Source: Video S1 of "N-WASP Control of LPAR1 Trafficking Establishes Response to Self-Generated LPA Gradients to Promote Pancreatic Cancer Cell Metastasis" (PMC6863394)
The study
The authors study the actin-regulating protein N-WASP in pancreatic ductal adenocarcinoma, using mouse tumours and cell lines derived from them, and test its part in cell migration and spread.

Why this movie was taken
It compares migration of cells with and without N-WASP in Insall chemotaxis chambers, on fibronectin-coated glass after overnight serum starvation, in a 20% serum (FBS) gradient. Greyscale transmitted-light images, no fluorescence shown. Seven labelled panels. Top: KPC (tumour cells with N-WASP), 15G (GFP) (N-WASP-deleted tumour line expressing GFP), 15N (Rescue) (same line re-expressing GFP-N-WASP). Middle: 35G (GFP) and 35N (Rescue), the same pair from a second tumour. Bottom: KPC CRISPR CTRL and KPC CRISPR N-WASP (N-WASP deleted). Each panel shows the chamber bridge, where cells were tracked; which side holds serum is not labelled. One image every 30 min for 48 h; the clock appears to read days:hours:minutes. Some panels are black by the last frame. Scale bar length not given.

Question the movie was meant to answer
How do cells with and without N-WASP move in a serum gradient, in direction and in shape?

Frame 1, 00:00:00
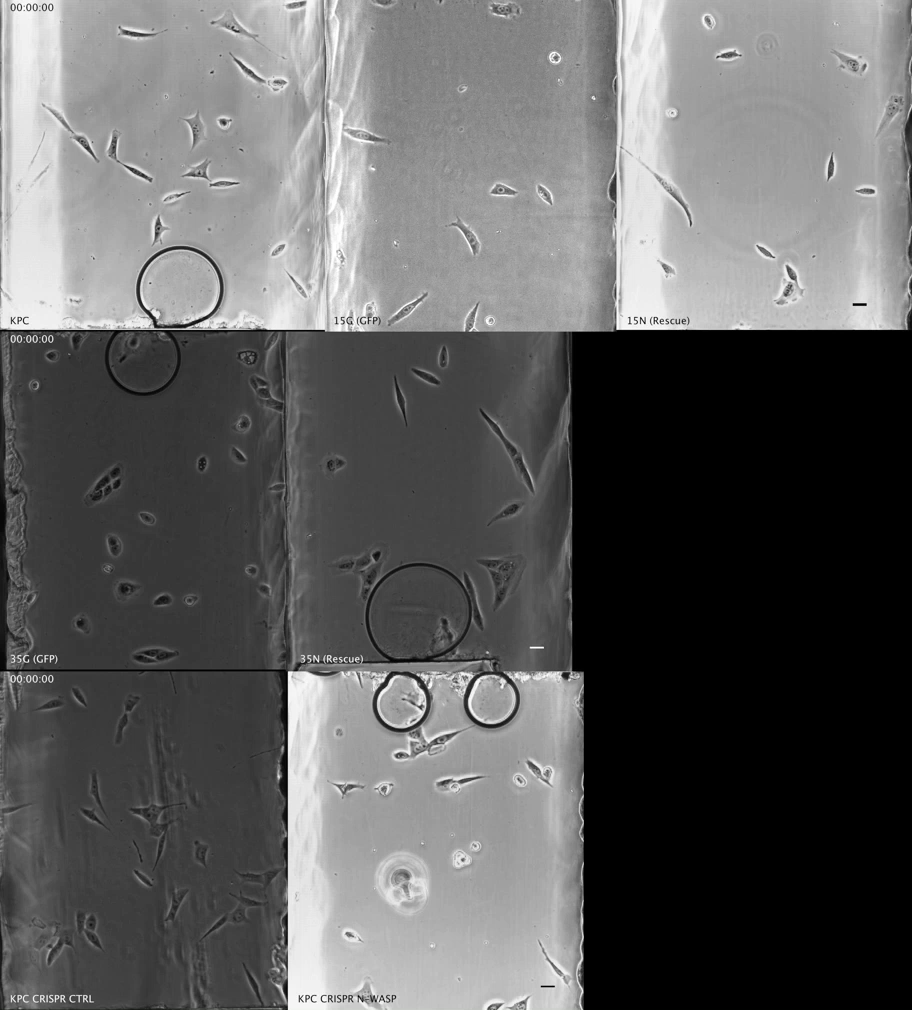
These are pancreatic ductal adenocarcinoma cells, sparse enough on fibronectin to migrate mostly as individuals. Such cells normally crawl by pushing out actin-rich protrusions, gripping fibronectin through integrins and contracting the rear with myosin. N-WASP, activated by Cdc42 and the lipid PIP2, switches on the Arp2/3 complex to nucleate branched actin. In other cells it serves endocytosis, membrane traffic and invasive structures, while the related WAVE complex drives most lamellipodia. Losing N-WASP might therefore spare crawling yet impair steering, shape or both. Serum, which contains attractants such as lysophosphatidic acid, supplies the directional cue, and the rescue lines test whether any defect is really due to N-WASP.

At time zero, after overnight starvation, the cells are attached but show no common orientation. KPC cells are spindles or angular, multipolar cells pointing in various directions, so any shared bias must appear later. N-WASP-deleted cells can still adhere and elongate, as the spindles in 15G and CRISPR N-WASP show. Many 35G cells are compact and oval, with one tight cluster, whereas several 35N cells are longer or more widely spread; that may reflect N-WASP, but could equally be incomplete spreading or variation between few cells. One frame says nothing yet about motility.

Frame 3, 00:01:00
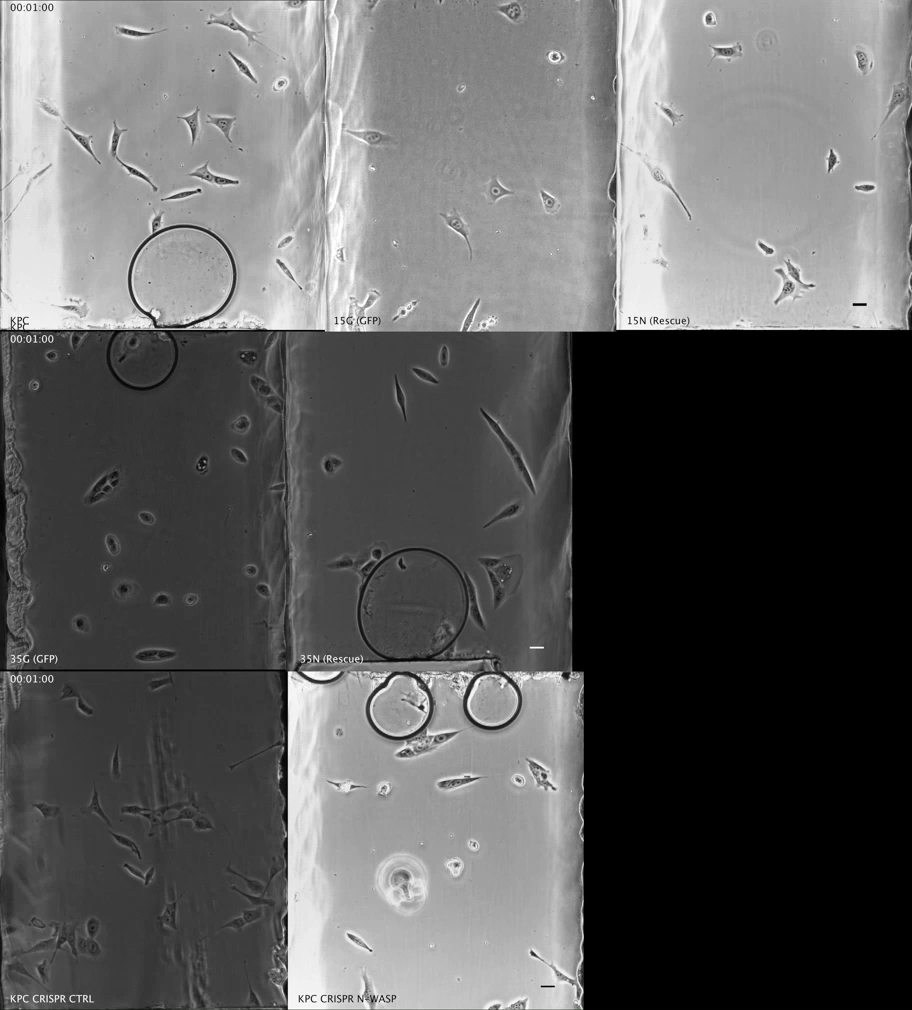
The tumour cells are already remodelling their adhesions and protrusions, but no panel yet shows a shared direction. KPC CRISPR CTRL cells move most: several shift by about a body length while marks on the glass stay put, and they go different ways, some meeting in a central group. This looks like polarised crawling that the gradient is not yet steering, perhaps because the gradient or the cells' response to it is still developing.

Rounded cells in KPC and 15N spread into angular shapes, as expected when actin pushes the edge out and integrins anchor it. An N-WASP-deleted 15G cell also goes from wedge-shaped to several-pointed, so protrusion can proceed without N-WASP, probably through WAVE and other actin nucleators. CRISPR N-WASP cells change shape but mostly stay in place.

35G cells hardly move and stay compact, making simple slow spreading less likely, but 35N rescue cells are nearly as still. Low motility in this pair therefore cannot yet be blamed on N-WASP loss.

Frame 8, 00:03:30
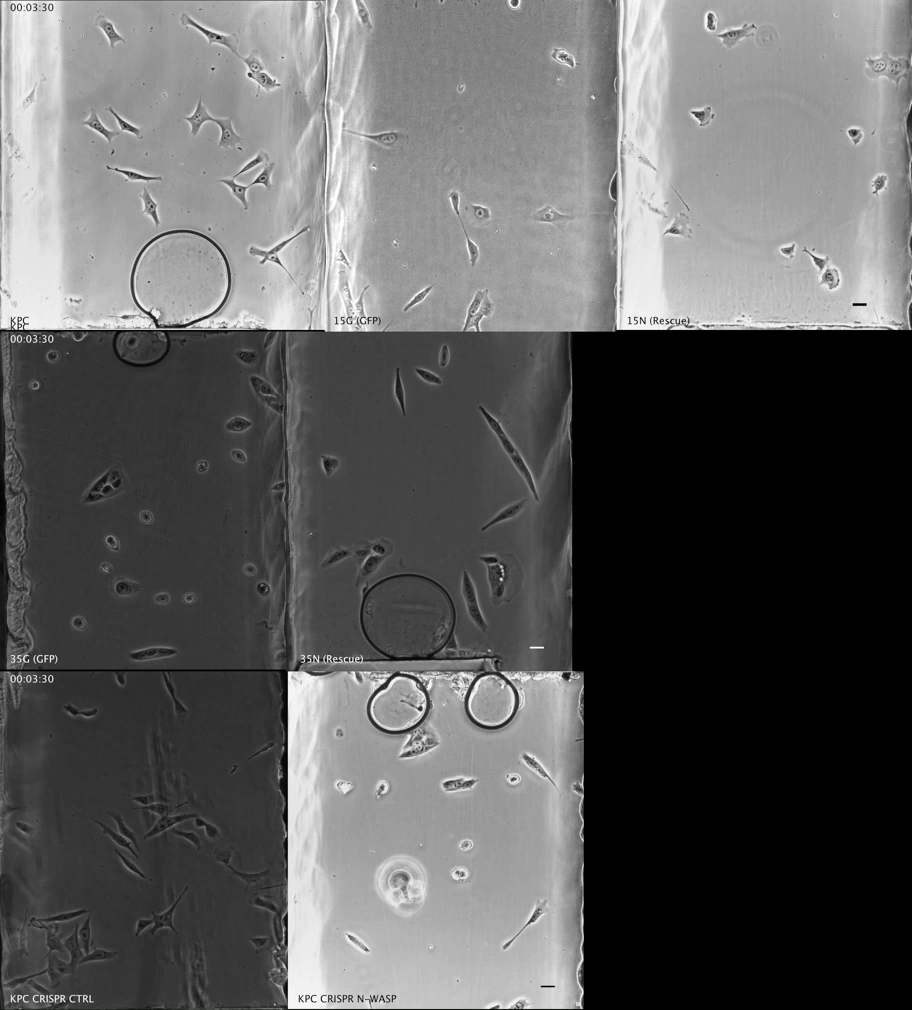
The motile tumour cells keep crawling, and a directional bias may be appearing in 15N. Most trackable rescue cells in 15N have shifted toward the same reservoir, some by about a body length, while marks on the glass stay put. That could be early chemotaxis, but the cells are few and the serum side is unlabelled. KPC and CRISPR CTRL cells still take mixed paths, and some CRISPR CTRL cells leave the central group, so contact is not trapping them.

An N-WASP-deleted 15G cell appears to divide: it rounds, elongates, then becomes two bodies joined by a thin bridge. A CRISPR CTRL cell probably divides too. N-WASP therefore seems dispensable for that division, whose contractile ring generally relies on formins and myosin II.

Another 15G cell advances slightly while its long tail stays attached, suggesting slow rear release. CRISPR N-WASP cells mostly remain in place, though one relocates and elongates. 35G and 35N both remain nearly stationary, so this pair still shows no rescue of motility.

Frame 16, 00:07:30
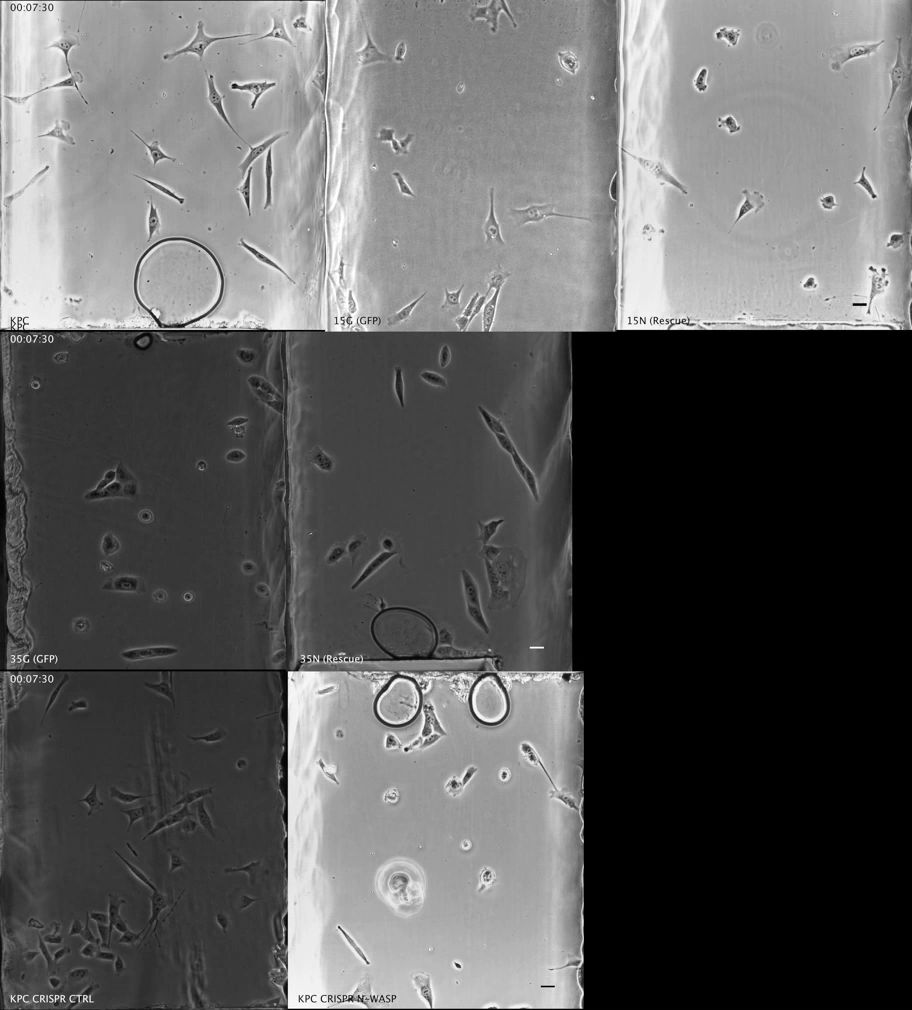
The tumour cells are now clearly more motile, with or without N-WASP. KPC cells disperse as thin, branched spindles, some reaching the left side of the bridge. In 15N, a rescue cell crosses inward from the left and another long cell follows, continuing the possible rightward bias, but several rescue cells shift little.

N-WASP-deleted cells also travel: a 15G cell trails a long rear process, and CRISPR N-WASP cells relocate, elongate and enter the bridge. One CRISPR cell near the right edge crawls away from its anchored rear and stretches it to about three body lengths by 04:30. By 05:00 the thread has snapped: the cell keeps a recoiling strand, and a short, dark piece of tail stays on the glass. Myosin II contraction probably pulled harder than the thinned tail could bear before its integrin adhesions let go. The earlier impression that these cells mostly stay put is therefore weakening, and N-WASP is not required for basic crawling, probably because WAVE-driven protrusion persists.

CRISPR CTRL cells become more numerous and smaller at the lower left, with some rounding first, suggesting division plus arrival of neighbours. 35G cells mainly spread and loosen their cluster, while 35N cells separate from one another locally, which shows changing contacts but little directed migration in either line.

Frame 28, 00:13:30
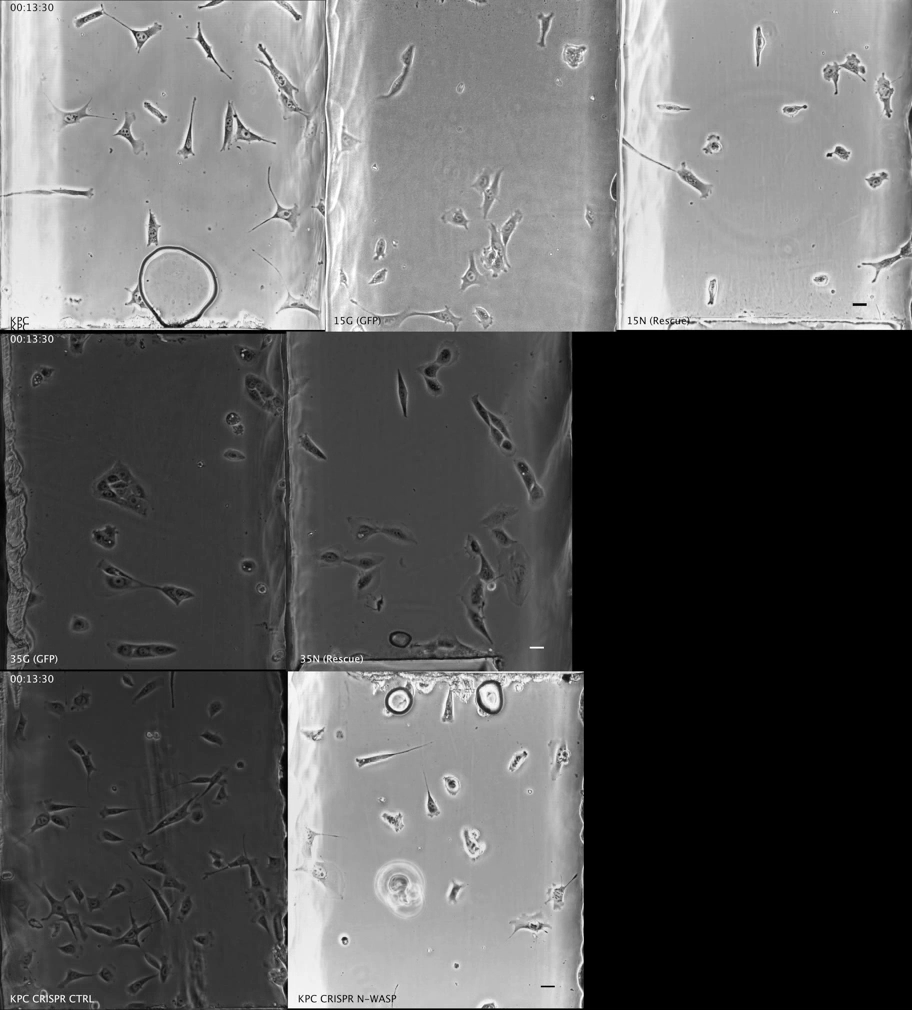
The tumour cells keep crawling over these six hours, many with the rear still anchored. In 15N, a cell on the left advances its broad front into the bridge while a very long, thin tail holds on; in KPC, a narrow spindle creeps in from the same side along a long, thin process. N-WASP-deleted CRISPR cells trail long tails too, but these point different ways, so the cells are polarised without sharing a heading. Tail retraction generally needs myosin II contraction and adhesion turnover; its slowness in both genotypes argues against a defect specific to N-WASP loss.

15G cells migrate from the lower edge into the bridge, mostly along it rather than toward either reservoir. CRISPR CTRL cells leave their crowded lower-left group and fill the lower half of the bridge, which could be chemotaxis or simple dispersal from high density.

35G cells flatten into a coherent island. Two others are joined by a thin strand, and since they began well apart they are more likely neighbours in contact than late daughters. The 35N chain breaks into two groups. Neither line yet shows convincing steering.

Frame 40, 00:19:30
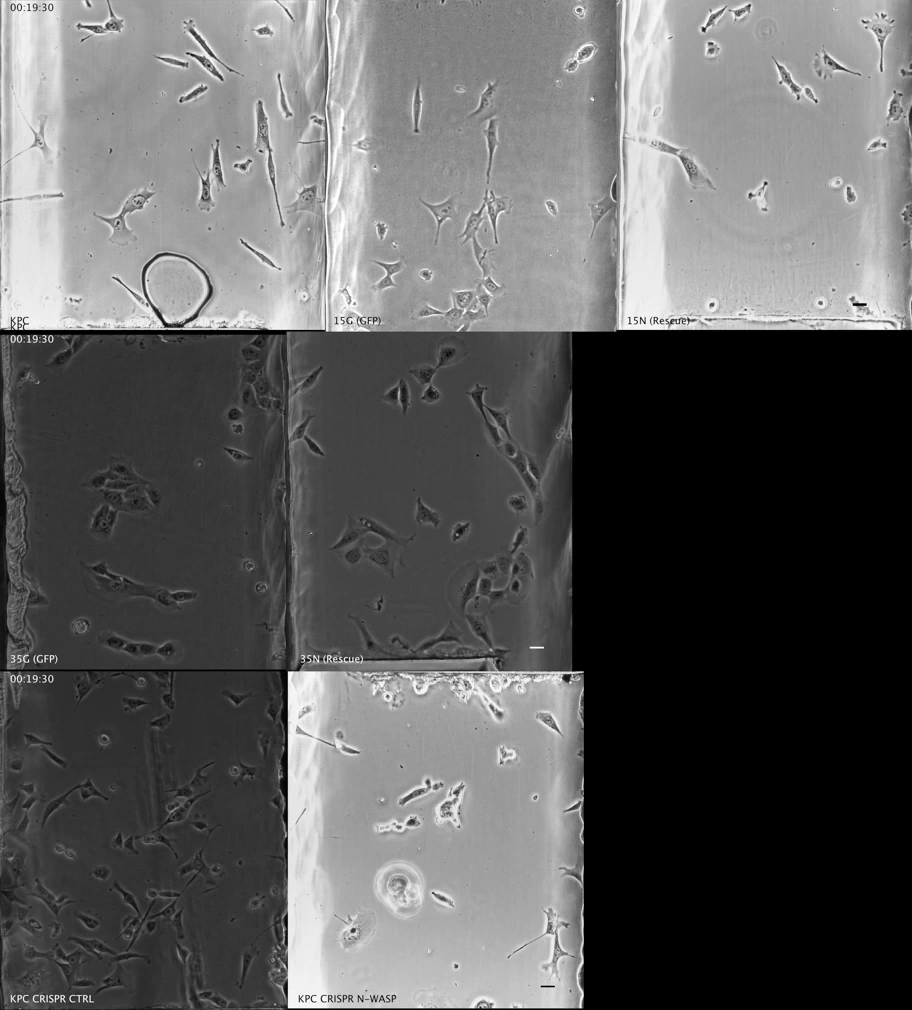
The tumour cells remain motile, and some of their long tails now let go. An N-WASP-deleted CRISPR cell at the left edge moves into the bridge, loses its long tail between about 16:30 and 17:30, and becomes a broad fan. N-WASP is therefore dispensable for that detachment, which probably needs myosin II contraction and adhesion turnover.

Three CRISPR N-WASP cells converge mid-bridge, hold contact for several hours, then largely separate, which looks like chance encounter rather than steering. 15G cells string out along the bridge in a loose chain. KPC and 15N cells still have mixed orientations, weakening the early rightward bias in 15N, and CRISPR CTRL cells spread more widely without an obvious common heading.

35G and 35N both form cohesive groups. The 35G strand loses its neighbours at about 15:00, touches them again by 17:30 and then thickens into a broad junction, so this is contact made and remade between neighbours, not a bridge awaiting abscission. This cohesion probably reflects the tumour of origin more than N-WASP.

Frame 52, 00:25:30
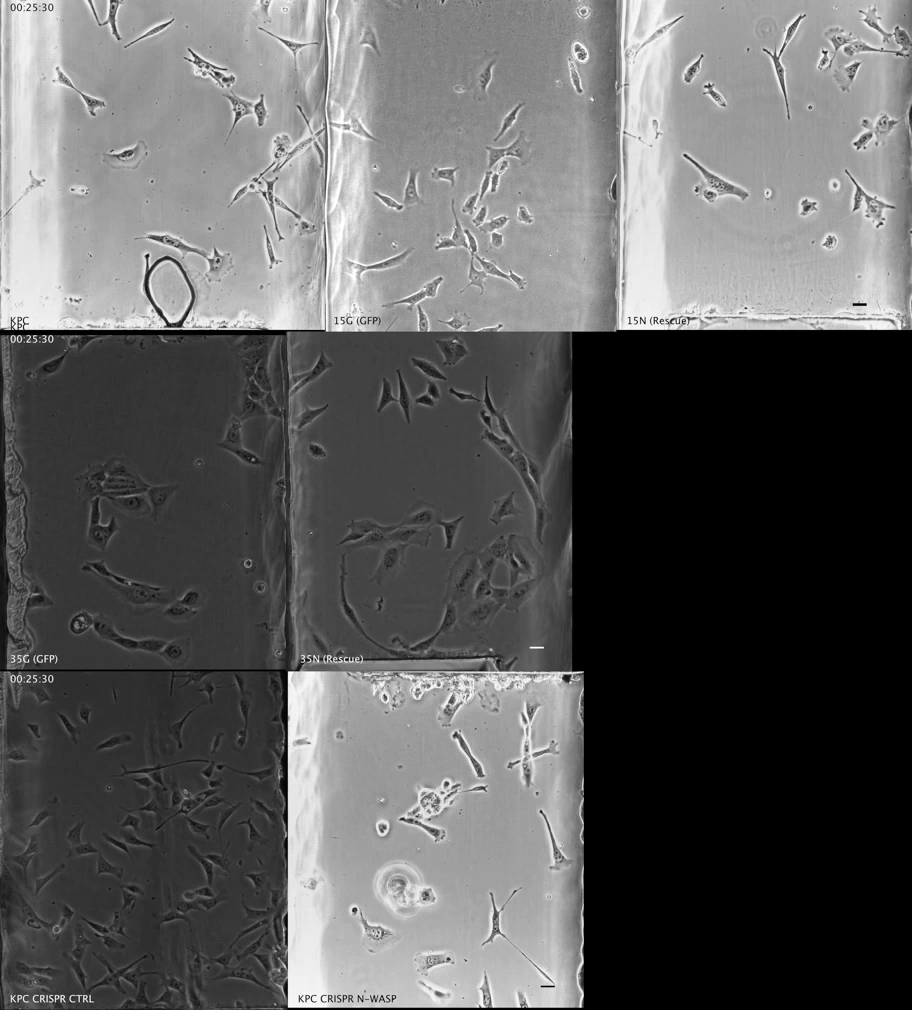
The tumour cells keep crawling, dividing and making contacts, still without N-WASP-dependent steering being evident. In CRISPR N-WASP, the fan-shaped cell rounds up by 20:30, holds two bodies at 21:00 and re-spreads as two cells that part by about 24:00. One goes back toward the left edge and the other becomes a new fan inside the bridge, so N-WASP is dispensable for this whole division, from rounding to separation. A cell on the right moves inward with a long tail pointing back toward its edge. The mid-bridge cells re-form a tight group, so these contacts are reversible.

Two 15N rescue cells that touch at 19:30 crawl apart and draw out a thin strand, which snaps at about 22:00. 15G cells become more numerous, still strung along the bridge; some round up, so division probably adds to immigration. CRISPR CTRL cells now spread more evenly into the right half, and several 15N cells sit near the right edge. Both fit rightward chemotaxis, but dispersal from a crowd and entry from the edge also would.

Several KPC spindles bundle near the right edge while others lie far left. 35N cells loosen locally, with one probable division, and one stretches into a long arc along the lower edge. 35G cells mostly rearrange within cohesive groups.

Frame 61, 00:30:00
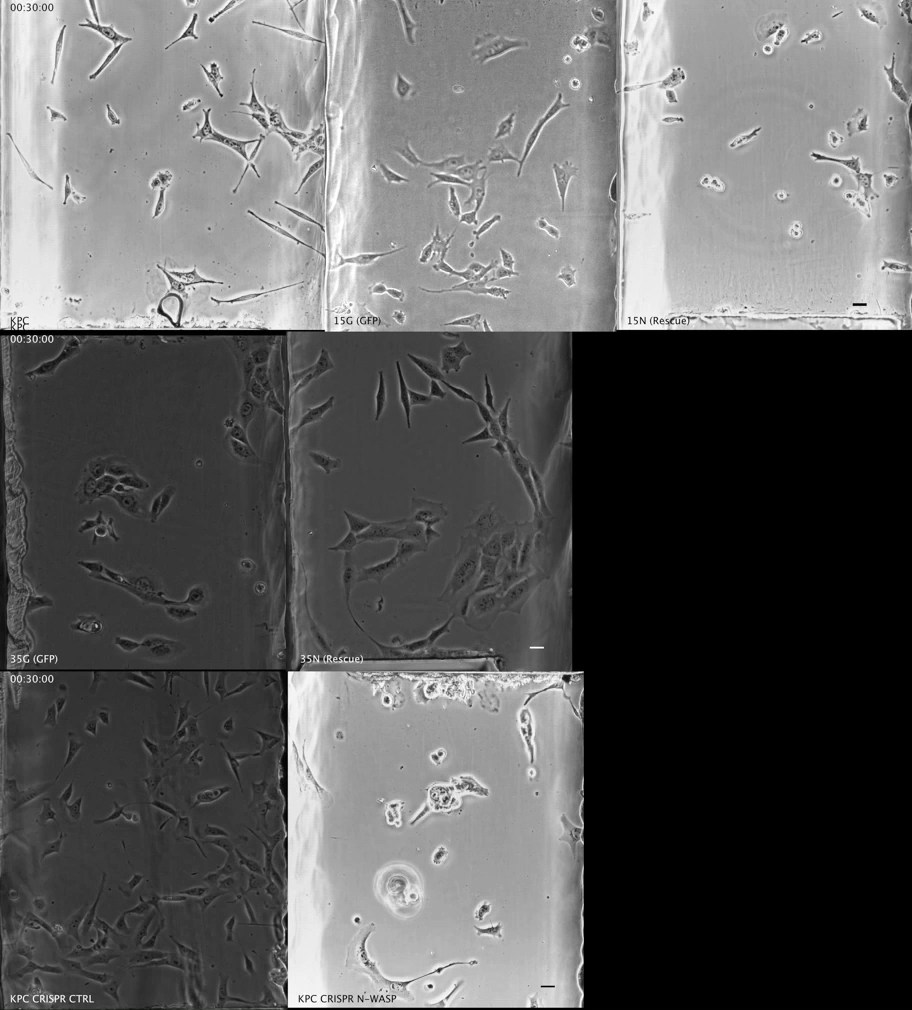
Several tumour cells divide in these hours, with or without N-WASP. In 15N, the large branched rescue cell stays spread until 28:30, rounds up within the next half hour and is a refractile pair by 30:00, probably its daughters, although death can look similar. In CRISPR N-WASP, the long-tailed cell on the right rounds by 29:00, becomes two bodies at 29:30 and two separate, pointed cells at 30:00. Rapid rounding and splitting therefore do not need N-WASP. Other 15N and CRISPR N-WASP cells are also small and compact; division, stress and loss of adhesion are all possible there.

The fan-shaped CRISPR daughter meets a second broad cell near the lower edge, which trails a long process. By 30:00 the two fronts run together as one crescent, showing that cells without N-WASP can still extend and make contact.

15G cells loosen their chain and spread along and across the bridge, which fits dispersal. 35G is less cohesive than I described: one cell leaves the island, rounds and regains points, and a spindle separates. In contrast, 35N cells bridge two groups and close the gap within their lower cluster. KPC spindles and CRISPR CTRL cells still show mixed orientations.

